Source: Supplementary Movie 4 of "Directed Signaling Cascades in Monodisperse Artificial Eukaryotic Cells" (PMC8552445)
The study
The authors use a two-inlet microfluidic device to make cell-free lipid vesicles of similar size (mean diameter about 73 µm), each an outer giant vesicle (GUV) enclosing two populations of roughly 400 nm vesicles (LUVs). They place a different enzyme in each compartment: α-glucosidase in LUVs with α-hemolysin pores, glucose oxidase in LUVs with smaller OmpF pores, and horseradish peroxidase in the GUV lumen.

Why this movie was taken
It films the three-compartment system after the trigger sugar stachyose (50 mM) is added outside, with α-hemolysin and the substrate Amplex Ultra Red. Magenta is Atto-633-DOPE, labelling the outer GUV membrane; red is resorufin, the fluorescent product that peroxidase makes from Amplex Ultra Red when hydrogen peroxide is present. The labelled LUVs do not appear to be displayed. Single-panel confocal time series, stated to cover 9 min; no clock is printed. The methods give 7.7 s per frame, which does not exactly match 56 frames in 9 min. Scale bar 100 µm.

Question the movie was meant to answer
Does the red signal change after the trigger is added, and if so where, when and how uniformly among the vesicles?

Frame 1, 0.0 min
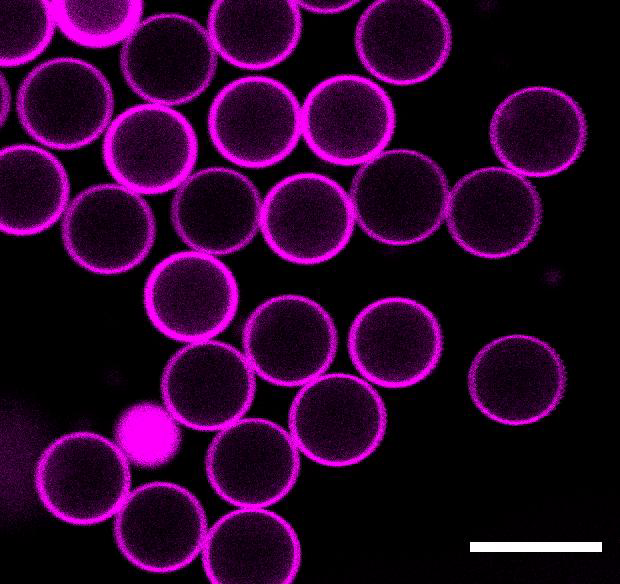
These are cell-free artificial cells, each a giant vesicle built to run a three-enzyme relay across nested compartments. α-Hemolysin added outside should insert into the outer membrane and let in stachyose and, if needed, Amplex Ultra Red. Stachyose should then enter the inner vesicles that carry α-hemolysin pores, where α-glucosidase releases glucose. Glucose can leave and pass through the narrower OmpF pores of the second population, whose limit of about 600 Da (PMC12718255) probably largely excludes the 667 Da tetrasaccharide. There, glucose oxidase uses glucose and oxygen to make hydrogen peroxide, and in the lumen peroxidase uses that peroxide to turn Amplex Ultra Red into fluorescent resorufin. Resorufin thus reports on the whole chain, and the experiment asks whether and how evenly it appears.

At this point the relay has no detectable output. The Atto-633-DOPE membranes form closed, round shells of similar size, about 70 to 75 µm across, that touch but remain separate, while their lumens are nearly dark. The faint luminal haze carries only the membrane signal, so it is probably out-of-focus lipid rather than product. The inner vesicles are not displayed here, but the companion movie of this same field (Supplementary Movie 3) shows label from inner vesicles filling every lumen, so the vesicles are loaded. Membrane label differs between neighbours, perhaps through residual lipid or oil or differing focal height. The small, uniformly filled body holds almost no inner-vesicle label in that companion movie, so it is probably a lipid-rich droplet rather than a vesicle.

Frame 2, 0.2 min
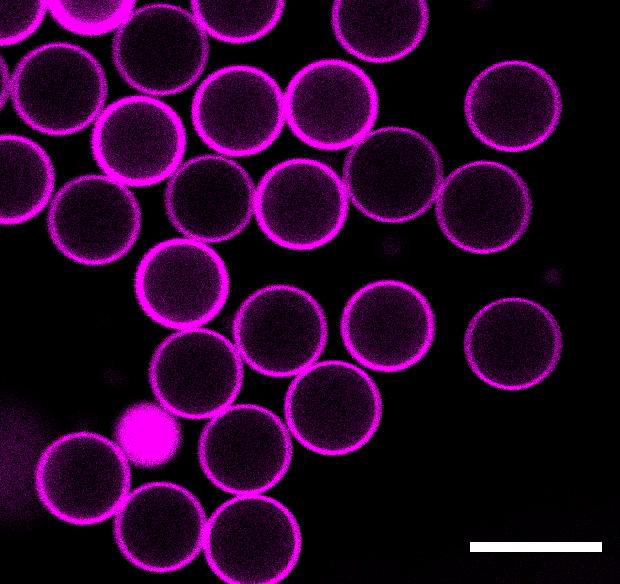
The relay still gives no visible output: about ten seconds on, no lumen has gained resorufin signal, and the faint haze still follows each vesicle's membrane brightness. A lag is expected. A small sugar should diffuse across a 73 µm lumen in roughly a second, so the delay more likely lies in α-hemolysin monomers binding and assembling into heptameric pores, then in crossing successive membranes and building up glucose and peroxide.

What did change is position. Most vesicles shifted together, while two vesicles and the lipid-rich body beside them stayed put, so this is not a movement of the whole field. The mobile ones are probably carried by flow from the additions, and the fixed ones stuck to the chamber floor. Vesicles slide past or separate from neighbours while staying round and intact, so their contacts are loose, with no sign of fusion, and there is no visible osmotic collapse or lysis so far.

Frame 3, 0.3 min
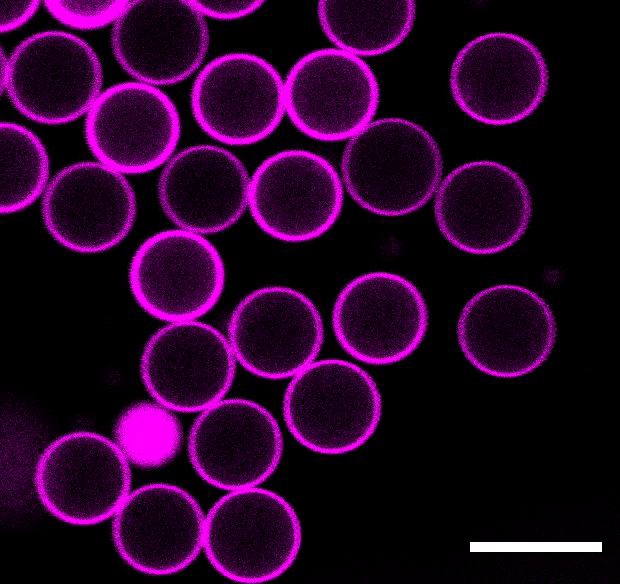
The relay still has no output that stands out from noise. The lumens stay as dim as before, strongly labelled vesicles still have the brightest haze, and any faint speckle is no larger than frame-to-frame flicker. The few extra seconds are consistent with a lag in pore assembly and intermediate build-up, but the movie cannot yet show which step is limiting.

The vesicles continue to be carried by flow, but unevenly. Packed ones mostly move 3 to 11 µm, while a lone vesicle outside the cluster moves about 24 µm. The two vesicles beside the lipid-rich body barely move, and neither do a vesicle at the cluster's edge and one within it, so adhesion to the floor or crowding probably holds more vesicles than noted earlier. Several neighbours part by about 4 to 6 µm, while those that stay pressed together keep separate, round membranes, so their contacts are weak and cause no visible fusion or rupture on this timescale.

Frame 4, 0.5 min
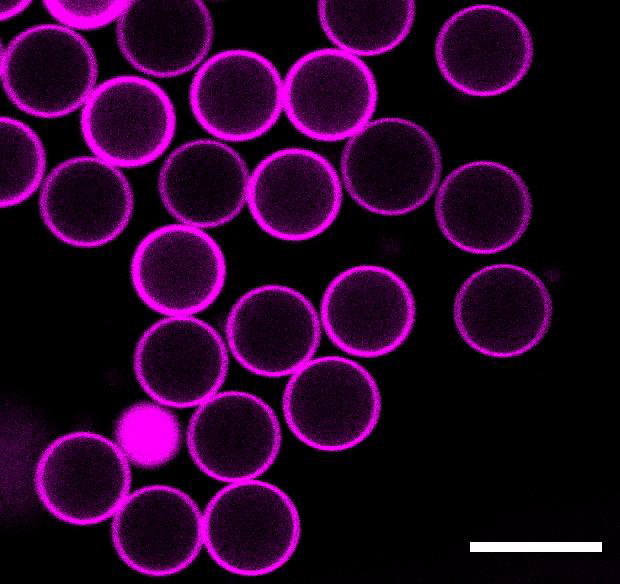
The relay still shows no output about 30 s into the movie. Lumens remain as dim as before, and their haze still scales with membrane label, so any resorufin is below what can be told from noise. Substrate entry, glucose build-up or peroxide supply could each be the holdup, and the movie cannot yet separate them.

The vesicles keep drifting in roughly the same direction, but neighbours increasingly set how far they go. The isolated vesicle farthest from the cluster travels about 24 µm and another lone one about 15 µm, while most packed vesicles move only a few micrometres and several barely shift. Because free vesicles still travel far, crowding and adhesion probably explain this better than fading flow. One vesicle is carried across a gap and stops against its neighbour; both membranes stay round and separate. Throughout, the shells remain intact, with no visible sign that added toxin or sugar has lysed or collapsed them.

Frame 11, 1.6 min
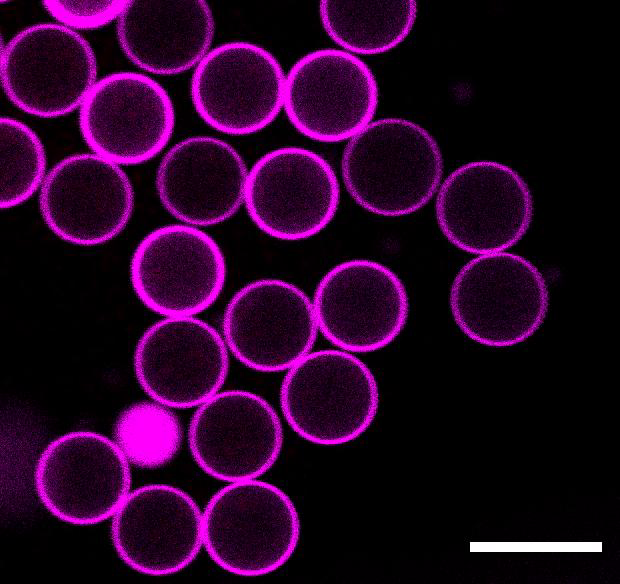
The relay gives its first output: resorufin rises above its flat baseline at about 1.3 to 1.5 min and by 1.6 min is present in most lumens, strongest in the part of the cluster farthest from the stray vesicles. It also appears in vesicles with modest Atto-633-DOPE label whose membrane haze has not changed, so it is not lipid haze. Lumens there carry about twice the signal of the medium beside them, as expected if peroxidase makes the dye inside, although a display floor that hides the weakest signal in the empty medium may exaggerate this. The outer chain has no secure signal yet. Peroxide is therefore reaching peroxidase, if this dye is the relay's product; the uneven start could reflect local differences in toxin or substrate delivery, or in pore number.

The packed vesicles come nearly to rest by about 0.8 min, and one lone vesicle stops as soon as it meets its neighbour. The farthest lone vesicle keeps travelling about 18 µm per frame interval until it leaves the field, slower than the 24 µm before. Flow has therefore eased somewhat, but contact and adhesion remain the main brake. Every shell still in view stays round and unfused.

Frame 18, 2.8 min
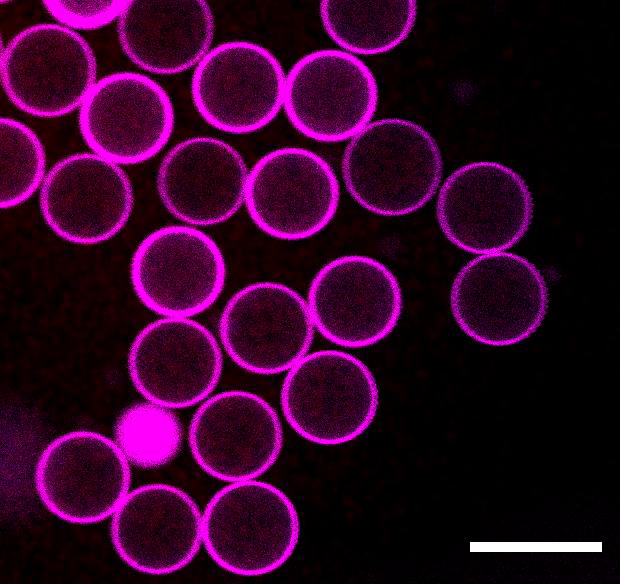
The relay is now running at its fastest pace so far: resorufin builds up steadily in all the lumens, and the outer chain joins at about 1.8 to 2.0 min, some 20 to 30 s after the leading vesicles. The gain spreads through whole lumens while most Atto-633-DOPE shells stay about equally bright, so lipid haze cannot explain it. Broad filling fits peroxidase dissolved in the lumen, with a small product that diffuses across quickly.

Output is uneven by region. Lumens in the part of the cluster farthest from the outer chain hold about three times as much as those in the chain. Neighbours brighten similarly, which suggests a regional cause, such as the direction from which toxin and sugar arrive or the sharing of diffusible intermediates, more than random differences in pore number.

The medium between vesicles also brightens but trails the lumens: lumens are about a fifth brighter than their surroundings on the leading side and more than twice as bright in the chain. That order favours production inside followed by escape, through α-hemolysin pores or across the membrane. Unencapsulated enzyme or light from out-of-focus lumens could still add to the medium. Drift is now only a few micrometres. The shells remain round and intact but are on average about 1% narrower, a first hint of water loss, so bursting does not explain the external signal.

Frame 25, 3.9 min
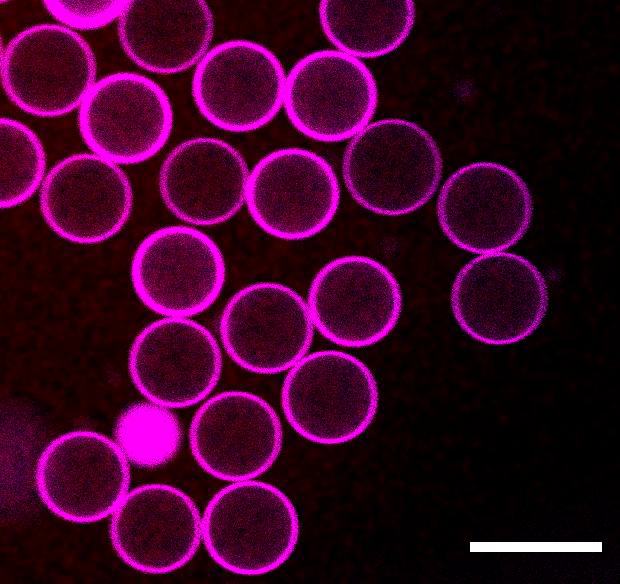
The relay keeps running almost as fast as before: the field's resorufin nearly doubles over this minute, without a burst, while most Atto-633-DOPE shells stay equally bright. Vesicles on the leading side gain most in absolute terms, so the difference across the cluster widens. The outer chain is nevertheless filling too, and the lead of the leading lumens over it falls from about threefold to two and a half. That is what a late start would give, rather than failure of the chain's vesicles to respond.

The medium brightens as well, fading toward the open side beyond the chain. Lumens and medium follow the same broad gradient, which supports a regional cause: resorufin probably leaks out and spreads, perhaps fed by more vesicles beyond the field, although earlier arrival of toxin and sugar on that side would also fit. Lumens still exceed the adjacent medium, by about a tenth on the leading side and more than half in the chain, so the medium is catching up. Because resorufin can also enter from outside, a lumen's brightness need not measure its own output.

The vesicles now barely move and remain round and unfused. Their diameters are on average nearly 2% below those before onset, so they are slowly losing volume, but neither rupture nor rearrangement explains the rise.

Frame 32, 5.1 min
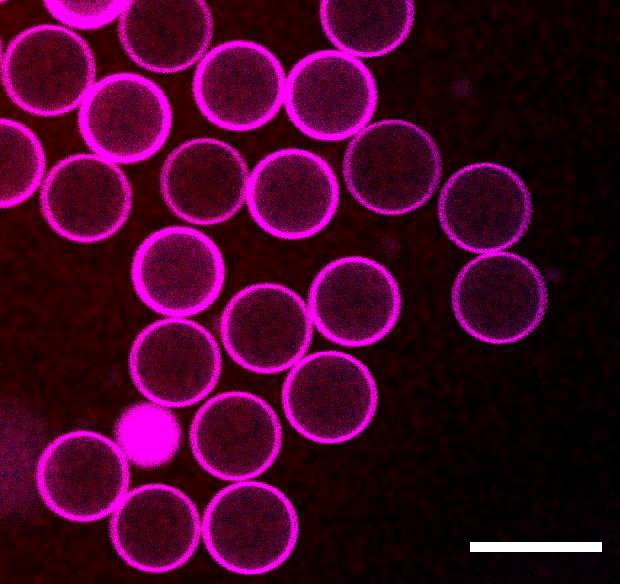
The relay continues but is slowing: resorufin rises by about a third over this interval, a gain some 25% smaller than in the one before. On the leading side the medium has now drawn level with the lumens; in the outer chain the lumens still hold about 30% more than their surroundings. This fits product made inside and leaking out, with little excess left once the surroundings fill. In other work α-hemolysin pores pass a 531 Da dye but not 70 kDa dextran (PMC7736871), so resorufin, at about 213 Da, should pass. Peroxide may also escape, which would slow the reaction inside.

The outer chain and the open side beyond it remain darkest but are catching up, the leading lumens now holding about twice as much as the chain's. A small dye should cross the gaps between vesicles in seconds but the whole field only over minutes, so neighbours would look alike while a broad gradient spreads outward from the crowded side. Uneven illumination can explain little of this, because a fixed light pattern would not let the dark side start later and then catch up, and inner-vesicle label in the companion movie of this field is only modestly weaker in the chain.

The shells remain still, round and similarly labelled, though still narrowing slowly, so leakage through intact membranes remains likelier than lysis.

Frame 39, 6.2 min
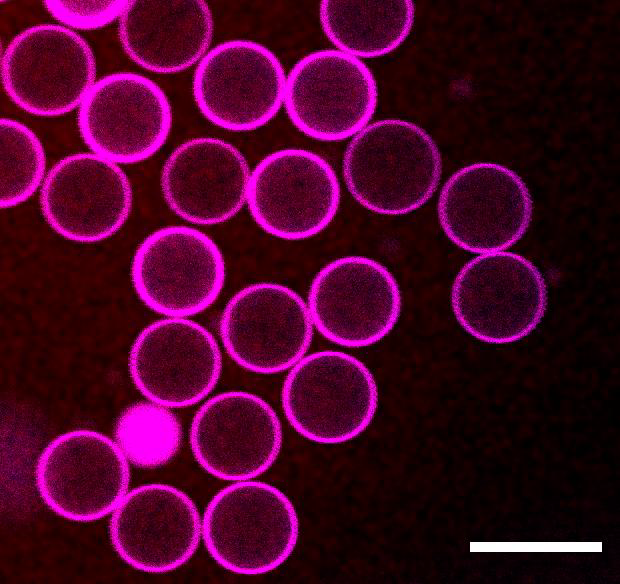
The relay is still running but slower again: resorufin rises by just under a fifth over this minute, without a burst. The largest absolute gain is in the medium on the crowded, leading side, which has now slightly overtaken the lumens there; the largest proportional gains are on the open side. Lumens holding a little less than their surroundings cannot be trapping the dye, and densely packed inner vesicles may leave less room for it or dim its light. Dye is therefore exchanging freely, and most of it probably ends up in the much larger outside volume.

Peroxidase, at about 44 kDa, should be too large for α-hemolysin pores, and other work expects proteins not to pass them (PMC7736871). The companion movie of this field shows the inner-vesicle label still inside the lumens, with no rise in the medium. The external signal therefore more likely reflects escaped dye than escaped enzyme, although enzyme left outside during preparation could still contribute. Light can also oxidise this class of substrate once some resorufin is present, but that reaction speeds itself up (PMC7954804), which does not resemble the slowing seen here; without a trigger-free control it is not excluded.

The outer chain and the open side beyond it remain darkest, so the broad gradient persists. The shells are still, round and similarly labelled, and on average about 3% narrower than before onset.

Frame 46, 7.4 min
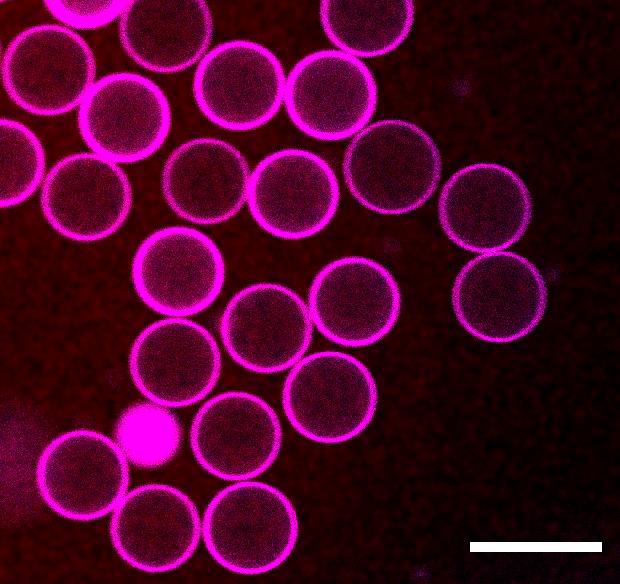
The relay keeps slowing: resorufin gains about an eighth over this interval, less than in the one before. On the crowded side the medium stays slightly above the lumens, and in the outer chain the two have now nearly drawn level. This again fits free dye exchange, with no product retained.

The steady loss of pace could come from Amplex Ultra Red running low, from escape and dilution of peroxide and glucose, from loss of enzyme activity, or from product spreading out of view; the movie cannot choose between these. α-Glucosidase may add a limit of its own: stachyose's glucose is capped by galactose, so an enzyme that usually attacks terminal glucose may release it slowly.

The outer chain and open side remain darkest more than five minutes after onset. The difference across the field has stopped widening and its ratio is shrinking, as expected if diffusion is smoothing a gradient whose supply is weakening. Light falloff could add slightly to what remains.

The shells stay still, round and similarly labelled, with no lysis, while continuing to narrow very slowly. A blurred lipid-labelled body at the cluster's edge looks brighter only because resorufin is building up in and around it; its lipid signal does not rise.

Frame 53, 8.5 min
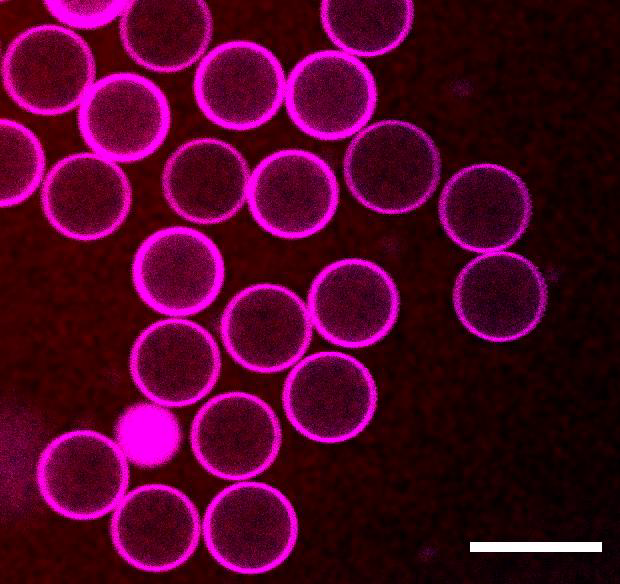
The relay is still producing a little: resorufin rises by about 6% over this minute, clear when the field is averaged although in a single lumen it is hardly larger than flicker. The rate is now about a quarter of its early value, so output is approaching a plateau without having reached it. Substrate or oxygen running down, enzyme losing activity, or escape balancing production would all look like this.

Over the whole movie so far, resorufin does appear after the trigger, emerging at about 1.3 to 1.5 min, rising fastest between about 2 and 4 min and then steadily slowing. It is uneven by region rather than vesicle by vesicle: neighbours look alike, no vesicle lights up alone, and the outer chain starts later and stays darkest. Lumens led the medium at first, but outside the chain the medium caught up by about 6 min and now slightly exceeds the lumens on both the crowded side and the open side. The dye is therefore not retained, and late lumen brightness cannot rank individual vesicles' activity.

The shells remain round, unfused and almost motionless, so their membranes survive the pore-forming toxin without visible lysis. Controls lacking stachyose or one enzyme would be needed to prove that the full cascade made this signal.

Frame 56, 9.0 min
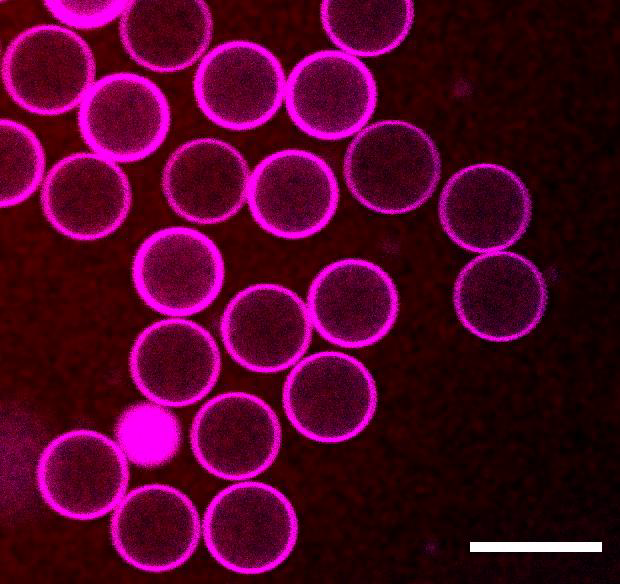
The relay is still creeping upward in these last 30 s: averaged over the field, resorufin gains a further 2 to 3%, about the same slow pace as in the minute before, and the gain is seen most consistently in the medium on the open side. Individual lumens vary only as much as flicker. The system is thus close to a plateau but still gaining slightly, whether from residual production or from dye still arriving from vesicles outside the field.

The regional pattern holds to the end, with the crowded side about twice as bright as the outer chain and its surroundings. The Atto-633-DOPE shells stay round, separate and in place, so nine minutes with α-hemolysin has caused no visible lysis. They end about 4% narrower than before onset, roughly a tenth of their volume. Touching neighbours have drawn closer together while the lipid-rich droplet keeps its size, so this is probably real water loss, to the added sugar or to evaporation, rather than a change of focus. Intact shells do not themselves prove that pores formed. The dye's level outside, now slightly above that inside, leaves open that some product was made outside the vesicles, although the lumens' early lead favours production within them.

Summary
These cell-free artificial cells pass chemical messages between nested lipid compartments. By design, α-hemolysin pores admit stachyose, α-glucosidase in one inner vesicle population releases glucose, and glucose oxidase in the other converts it, with oxygen, to hydrogen peroxide. In the lumen, peroxidase uses that peroxide to make resorufin. Only this last product and the Atto-633-DOPE outer membranes are displayed here; the companion movie of the same field shows inner-vesicle label in every lumen throughout. From 0.0 to about 0.8 min flow probably carried the vesicles until contact or adhesion stopped most of them, and the lumens stayed dim. Resorufin emerged at 1.3 to 1.5 min, a lag that probably covers pore assembly and build-up of intermediates. It rose fastest from about 2 to 4 min, then slowed steadily to about a quarter of that pace, and was still creeping up at 9.0 min, close to a plateau. Lumens led the medium at first; the medium later caught up and slightly passed them, so product probably escaped through the pores. The outer membranes stayed closed and unfused but narrowed by about 4%.

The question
Yes: resorufin rises after the trigger. It is absent to about 1.1 min, emerges at 1.3 to 1.5 min in the crowded part of the cluster and at about 1.8 to 2.0 min in the outer chain, and approaches a plateau by 9.0 min. It fills lumens diffusely and also appears in the medium. Neighbouring vesicles look alike, but the crowded side leads: it reaches half its final signal at about 3.4 min, against 5.4 min on the open side, and ends about twice as bright. The movie answers the question well for timing and regional pattern. Dye exchange with the medium prevents ranking of individual vesicles, and without controls the movie cannot show that stachyose and all three enzymes caused the rise.

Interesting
1. Lumens are brighter than their surroundings early, by about a fifth on the crowded side at 2.8 min, level at about 5 min and slightly dimmer at 9.0 min. This fits production inside followed by leakage as production slows. I am confident of the crossover, moderately of the cause, because a display floor and dimming by packed inner vesicles could contribute. Test: raw channel data, catalase added outside, and vesicles without stachyose.

2. The response spreads across the cluster, the open side lagging by about two minutes. That is roughly the time a small molecule needs to diffuse some 300 µm, so vesicles probably share product, trigger or intermediates. Fixed uneven illumination would not create a delay, and inner-vesicle label in the companion movie is only modestly weaker in the chain. I am confident that most of the pattern is real, but not whether trigger or product travels. Test: add trigger from the opposite side, and compare isolated with crowded vesicles.

3. Nearly all vesicles narrow by about 3–6% between about 1.1 and 9.0 min, a mean volume loss of roughly a tenth, while the lipid-rich droplet keeps its size and several touching neighbours draw closer. Water loss to 50 mM added sugar, about 14% of volume if the buffer is near 300 mOsm and the sugar stays outside, would be of this size; evaporation is an alternative. If osmotic, sugar equilibrates slowly through the pores. I am confident of the shrinkage, less of its cause. Test: iso-osmotic stachyose, with and without α-hemolysin.

